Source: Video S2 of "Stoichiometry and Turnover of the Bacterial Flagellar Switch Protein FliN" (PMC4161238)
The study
The authors label FliN, a protein of the switch complex (C ring) at the cytoplasmic side of the flagellar motor, in living Escherichia coli. They use fluorescence microscopy to study how many copies a motor holds and whether they exchange, in motors with different rotation directions.

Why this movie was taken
It accompanies observations of how labelled FliN is distributed and behaves in cells stuck to the coverslip, rather than tethered by a flagellum and rotating. The strain is JPA811: genomic fliN replaced by cyPet-fliN, sticky fliC, cheY deleted, and the constitutively active CheY D13K/Y106W expressed from a plasmid, so motors are locked clockwise. There is one greyscale panel; brightness is CyPet-FliN fluorescence (440 nm laser). Exposure is 40 ms per frame; the methods give 25 Hz imaging, but the frame interval of this file is not stated. The caption gives a field of view of 6 by 6 µm; the methods' 50 nm per pixel would make 80 pixels 4 µm, so the scale is uncertain. No clock or scale bar is visible.

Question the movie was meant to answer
Where is CyPet-FliN signal seen in these stuck cells, and how does it behave over time?

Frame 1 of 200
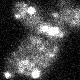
In these *E. coli* cells, labelled FliN sits in two pools: concentrated in a few compact foci, and probably spread thinly through the cell bodies. FliN normally joins FliM and FliG in the C ring, which hangs from the cytoplasmic face of the flagellar motor. Active CheY binds this ring and switches rotation from counterclockwise to clockwise. Here the CheY mutant stays active without phosphorylation, so motors should be locked clockwise, although rotation cannot be seen in stuck cells.

A C ring is roughly 45 nm across, far below the resolution limit, yet holds about a hundred FliN copies or more, so a single motor should appear as one bright spot. The isolated foci near cell margins fit that. The elongated bright mass between neighbouring cells probably contains two or more motors too close to separate, or an aggregate; saturated display prevents comparing their FliN content. The haze that outlines the cells is probably unassembled FliN, alone or bound to FliM, plus out-of-focus light and flavin autofluorescence, which no unlabelled control here separates from CyPet. The widest body, called the large cell here, is about 1.6 µm across if pixels are 50 nm, nearly twice a normal cell, so it is probably two cells side by side. Fainter patches could be partial rings, motors above the focal plane or moving complexes.

Other work shows that switch proteins exchange between motors and this pool, for FliM over about 50 s (PMC7064772). The coming frames test which signals stay anchored, which move, and how quickly CyPet bleaches.

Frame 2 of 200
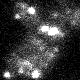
The bright FliN assemblies stay anchored while the haze dims in every cell. The strong foci hold position, as expected for C rings attached to motors embedded in the envelope, and the smaller focus at the edge of the upper cell also persists, so it is probably a fixed or slow-moving complex rather than noise. Free FliN should cross much of a cell within a few tens of milliseconds, blurring into haze.

The haze loses roughly a quarter of its brightness in this one step, whereas the weaker, unsaturated foci together lose little. A laser fluctuation would dim both alike, so it is an unlikely main cause. Something in the haze probably bleaches faster than assembled FliN: dispersed CyPet-FliN, or autofluorescence from flavins, which contribute to *E. coli* autofluorescence (PMC6092379). Recruitment of the pool into motors is unlikely, since switch-protein turnover is much slower if frames are about 40 ms apart, and the foci do not brighten.

With less surrounding signal, the elongated mass narrows at its middle into two lobes, favouring at least two neighbouring assemblies, probably motors, that were already there rather than one splitting.

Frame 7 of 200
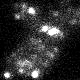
The haze goes on bleaching while the FliN assemblies barely dim. The haze loses about another fifth, gradually and in all cells, without recovering, whereas the weaker foci, which lie mostly within the display range, keep their brightness over their surroundings to within about a tenth. The saturated cores contract, most clearly in the left lobe of the pair, in the upper cell's focus and in the strong focus at the lower end of the large cell. That need not mean loss from the assemblies: as the overlying haze fades, the flanks of each spot drop below display saturation. A C ring does not get smaller, and loss of FliN by exchange over roughly 0.2 s (if frames are 40 ms apart) should be negligible.

Several weaker FliN foci stay put throughout: one at the edge of the upper cell, one near the lower end of the large cell and one along its right margin. Free FliN would not return to the same places, so these are probably membrane-anchored partial rings or out-of-focus motors. The rest of the haze only flickers, with no trackable moving complex.

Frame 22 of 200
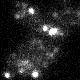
Bleaching now shows in both pools, but unequally: by the end of this interval the haze in the large cell has lost about another quarter, and the weaker foci, measured above their surroundings, somewhat less, about a sixth. No assembly visibly moves, forms or breaks up over about 0.6 s (if frames are 40 ms apart). Slower loss from the foci fits either a haze that is partly autofluorescence or a dispersed pool that bleaches faster. Exchange is too slow to explain it, and any that occurs is hidden beneath the bleaching.

The two lobes of the bright pair now separate clearly and keep their spacing, which strengthens the case for distinct anchored assemblies. The larger lobe remains elongated and has a weak shoulder, so it may still contain more than one motor. The weak signal along the large cell's right margin often resolves into two fixed spots, probably two dim assemblies.

A broad patch near that cell's lower end also persists. Freely diffusing FliN should even out within this time, so the patch is probably defocused motors on another part of the envelope, slow-moving complexes, or extra cell thickness where cells overlap.

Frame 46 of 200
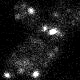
Bleaching has brought some FliN assemblies within the display's range, so differences between foci are starting to show. Over about 1 s (if frames are 40 ms apart), the upper cell's focus and the smaller lobe of the pair lose most of their saturated area. The larger lobe and the two foci near the lower edge stay largely saturated. The early drop-out of the upper focus need not mean fewer FliN: it is broader than the sharp focus at the large cell's lower left but gives off at least as much light in total, so it probably lies farther from focus or holds two close assemblies. The smaller lobe is compact and probably does emit less. The larger lobe is still bright and elongated, and its weak shoulder persists, which again suggests more than one motor.

No assembly appears, splits or travels; small shape changes are no larger than the frame-to-frame flicker. The haze thins further without refilling. The large cell's broad patch fades in place, with a weak focus persisting at its lower edge, so free-moving complexes are a less likely source than defocused, anchored FliN or cell overlap.

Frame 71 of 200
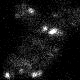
One FliN assembly changes arrangement while its neighbours stay anchored. The strong focus at the large cell's lower edge is single at first, though broader than one motor should look, then becomes two adjacent lobes within roughly 0.2-0.3 s (if frames are 40 ms apart). The lobes then persist, about 0.2-0.25 µm apart if pixels are 50 nm. Bleaching could unmask overlapping assemblies but not put lasting signal where it was weak, and the fixed neighbours argue against drift of the field.

The focus therefore probably held at least two FliN-containing complexes all along, and the dimmer one shifted along the envelope. As the new lobe emerges, the old one dims by a similar amount and their summed brightness stays about level, so fresh recruitment of FliN is unlikely. Reading this focus as a single fixed motor is no longer tenable. Basal structures not yet locked to the cell wall can move in the inner membrane, as shown for young basal bodies in *Bacillus subtilis* (PMC12153297), so incompletely anchored motors are plausible; an aggregate or local envelope movement is also possible.

Elsewhere the foci fade in place, and the upper cell's focus has largely left saturation, consistent with continued bleaching.

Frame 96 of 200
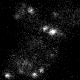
One FliN assembly moves along the envelope of the large cell while its neighbour stays put. Of the two lobes at the lower edge, the dimmer one slides away along the cell margin by about 0.15 µm (at 50 nm per pixel) over roughly 0.4 s (if frames are 40 ms apart), pauses for about as long, then makes a smaller second shift the same way just before the interval ends. The two are now clearly separate spots about 0.4 µm apart, and in this interval only the dimmer one makes a lasting move.

A move this small and slow is far below what free FliN would do. It suits a large complex drifting in the inner membrane, perhaps a motor precursor not yet fixed to the peptidoglycan, and the pause could be chance or brief confinement. A vesicle-like aggregate or a local shift of the envelope cannot be excluded.

All other strong foci hold their places to within about 0.02 µm and, with the haze, continue to dim through bleaching. The larger lobe of the central pair keeps its elongated shape as its saturated area contracts, as expected if two assemblies lie roughly 0.15-0.2 µm apart.

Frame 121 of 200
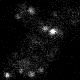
The second FliN assembly at the large cell's lower edge now proves mobile too. It hardly moves at first, then drifts along the margin away from its partner, covering about 0.15 µm (at 50 nm per pixel), nearly all of it in about 0.4 s shortly before the end of the interval (if frames are 40 ms apart). The dimmer partner wanders back and forth by up to about 0.1 µm around its new place, clearly more than the fixed foci do.

Because the two shift at different times and in opposite directions, while the other bright foci hold still, stage drift or whole-cell movement is unlikely. Independent, slow diffusion of large complexes in the inner membrane fits better, probably motor precursors not yet locked to the peptidoglycan, though mobile aggregates remain possible. Nothing here requires active transport.

The drifting spot also looks dimmer and broader at the end, from bleaching, flicker or a change in focus. A weak focus beneath the broad patch stays in place and stands out as the haze bleaches, favouring an anchored, dim assembly there.

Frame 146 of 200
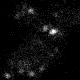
Of the two mobile FliN assemblies at the large cell's lower edge, one has paused and the other keeps wandering. Over about 1 s (if frames are 40 ms apart), the spot nearer the anchored lower focus holds its new position until the last few frames. The outer one moves first slightly inward, then outward along the margin by about 0.15 µm (at 50 nm per pixel), several times the scatter of the fixed foci, so the pair reaches its widest spacing, about 0.55 µm. Stops and starts like these are expected from random diffusion of a large membrane complex, but temporary confinement or capture by the peptidoglycan would make the inner spot look the same. One pause cannot show that it has become a finished motor.

The other strong foci stay anchored while CyPet bleaches. The focus beyond the mobile pair has dropped out of saturation, and only a small core of the larger central lobe still reaches the display limit. That lobe remains the brightest despite the same illumination, consistent with more than one C ring or better focus. A weak focus in the neighbouring upper cell persists in place, so it is probably a dim, anchored assembly. No visible refilling suggests fresh FliN recruitment.

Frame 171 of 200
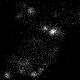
The two mobile FliN assemblies in the large cell partly close their gap, from about 0.55 to 0.42 µm (at 50 nm per pixel), so the inner spot's pause was not lasting capture. The spot nearer the anchored lower focus shifts along the margin toward its partner by about 0.1 µm, nearly all of it in the first 0.3-0.4 s (if frames are 40 ms apart), and then stays. The partner holds meanwhile and comes back inward by about 0.05 µm near the end. Since each had previously moved away from the other, this is a reversal by both, which favours slow random diffusion of large membrane complexes, perhaps motor precursors, over directed motion. The spots stay separate, giving no evidence of merging or attraction.

The other strong foci hold their places, so the cell itself has not shifted. CyPet bleaching continues: the larger central lobe is barely saturated, though its dim shoulder persists, and the weak right-margin foci are nearly lost in noise in single frames. Their fading need not mean that those assemblies came apart.

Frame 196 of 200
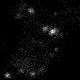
Most FliN assemblies hold their places while CyPet goes on bleaching, and the mobile pair makes only small moves. The spot nearer the anchored lower focus slips back from its partner by a little under 0.1 µm (at 50 nm per pixel), the larger part of it early. The outer one drifts slightly inward and then back out, by about as much. Both moves are small but exceed the scatter of the fixed foci, so neither complex is yet held as firmly as its neighbours. In the last frame the outer spot spreads into a faint speckle. One such change could be noise, a small move out of focus or loosening of the complex, so it is not evidence of disassembly.

The two weak foci on the large cell's right margin show again at their old positions after nearly sinking into noise. This supports dim, anchored assemblies that had not come apart. The larger central lobe and its shoulder fade in place, and neither the foci nor the haze visibly recovers.

Over roughly 8 s (if frames are 40 ms apart), most FliN foci behave like fixed motors, and only one pair has clearly moved along the envelope. Exchange with the pool cannot be read from this record: bleaching dominates, and turnover in other work is slower.

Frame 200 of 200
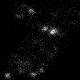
The FliN assemblies do not visibly rearrange over these last frames, about 0.16 s if frames are 40 ms apart. The outer spot of the mobile pair is compact again at its old place one frame after it broke into speckle, and it stays there. That blur was therefore probably noise or a brief focus change, since a complex that had come apart would be unlikely to reassemble so fast in the same spot. Its partner and the two central lobes only jitter, while the right-margin foci and the one beneath the broad patch flicker near the noise.

The movie thus ends with FliN in the same two pools: foci that are mostly anchored, as expected of C rings in motors fixed to the wall, and a bleached, faint cytoplasmic haze. The one mobile pair shows that not every FliN focus is a fixed motor, and precursors in the inner membrane remain the likeliest, though unproven, explanation.

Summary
FliN is shared between C rings on flagellar motors and a dispersed cytoplasmic pool. In these stuck *E. coli* cells, CyPet-FliN forms several strong foci, some weaker ones and a haze outlining the cell bodies. Times assume 40 ms per frame and distances 50 nm per pixel. The haze fades fast, losing over half its brightness in the first second (frames 1-22) and about nine tenths by the end. Weak foci fade more slowly, by about a quarter and then about 70%. Neither recovers, so bleaching is the likeliest cause; the faster haze may include autofluorescence. Most foci hold position within about 0.02 µm for all 8 s, as expected of motors fixed to the cell wall. One focus at the large cell's lower edge behaves differently: it resolves into two from about 2 s (frames 49-57) without a rise in summed brightness. The outer spot moves by 3.8 s and the inner by 4.8 s, reaching a gap of about 0.55 µm near 5.8 s, which partly closes by 6.8 s. They probably are large complexes diffusing slowly in the inner membrane. No assembly visibly forms or disappears for good.

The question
The movie answers this partly. Clearly, CyPet-FliN appears in compact foci, many near cell margins, over a dispersed haze that is probably partly FliN (frames 1 and 22). Most foci stay in place while both signals fade (compare frames 1, 96 and 200), and one pair moves (frames 49-196). Foci as motors is an inference from their anchoring and the known C ring; the movie carries no second motor marker. It cannot show whether FliN exchanges, because bleaching dominates and 8 s is short against published turnover of about 50 s for FliM (PMC7064772). Early saturation prevents copy counting, the scale and frame interval are uncertain, and clockwise rotation is not visible.

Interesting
1. The mobile pair. Its back-and-forth movement, roughly 0.002-0.005 µm²/s, could reflect motor precursors not yet locked to the wall, or membrane-associated aggregates. In *Bacillus subtilis*, young basal bodies are mobile and rod assembly helps immobilise them (PMC12153297). The authors also describe moving spots in another strain, JPA810, so mobility is probably not peculiar to clockwise-locked motors. I am confident the spots move relative to neighbouring foci, but unsure of their identity. Test: track CyPet-FliN with labelled FliG or FliF and a late marker such as FlgE hook, and compare cells lacking FliF.

2. Weak foci that stay put. Those on the large cell's right margin and beneath its broad patch could be partly assembled C rings or complete motors out of focus. I am fairly sure they are fixed, but focus alone could explain their dimness. The large cell is about twice a normal width, so it may be two cells side by side. Test: z-stacks or TIRF, with a membrane stain and a basal-body label for normalising FliN content.

3. The close-set central lobes. The larger stays brightest, has a persistent shoulder and stays elongated as it bleaches, so it may hold two motors less than 0.2 µm apart, or the assemblies may belong to adjoining cells. Two assemblies across the lobes are likely; more is plausible but unproven. Test: a membrane stain with super-resolution imaging, and stepwise bleaching without saturation.

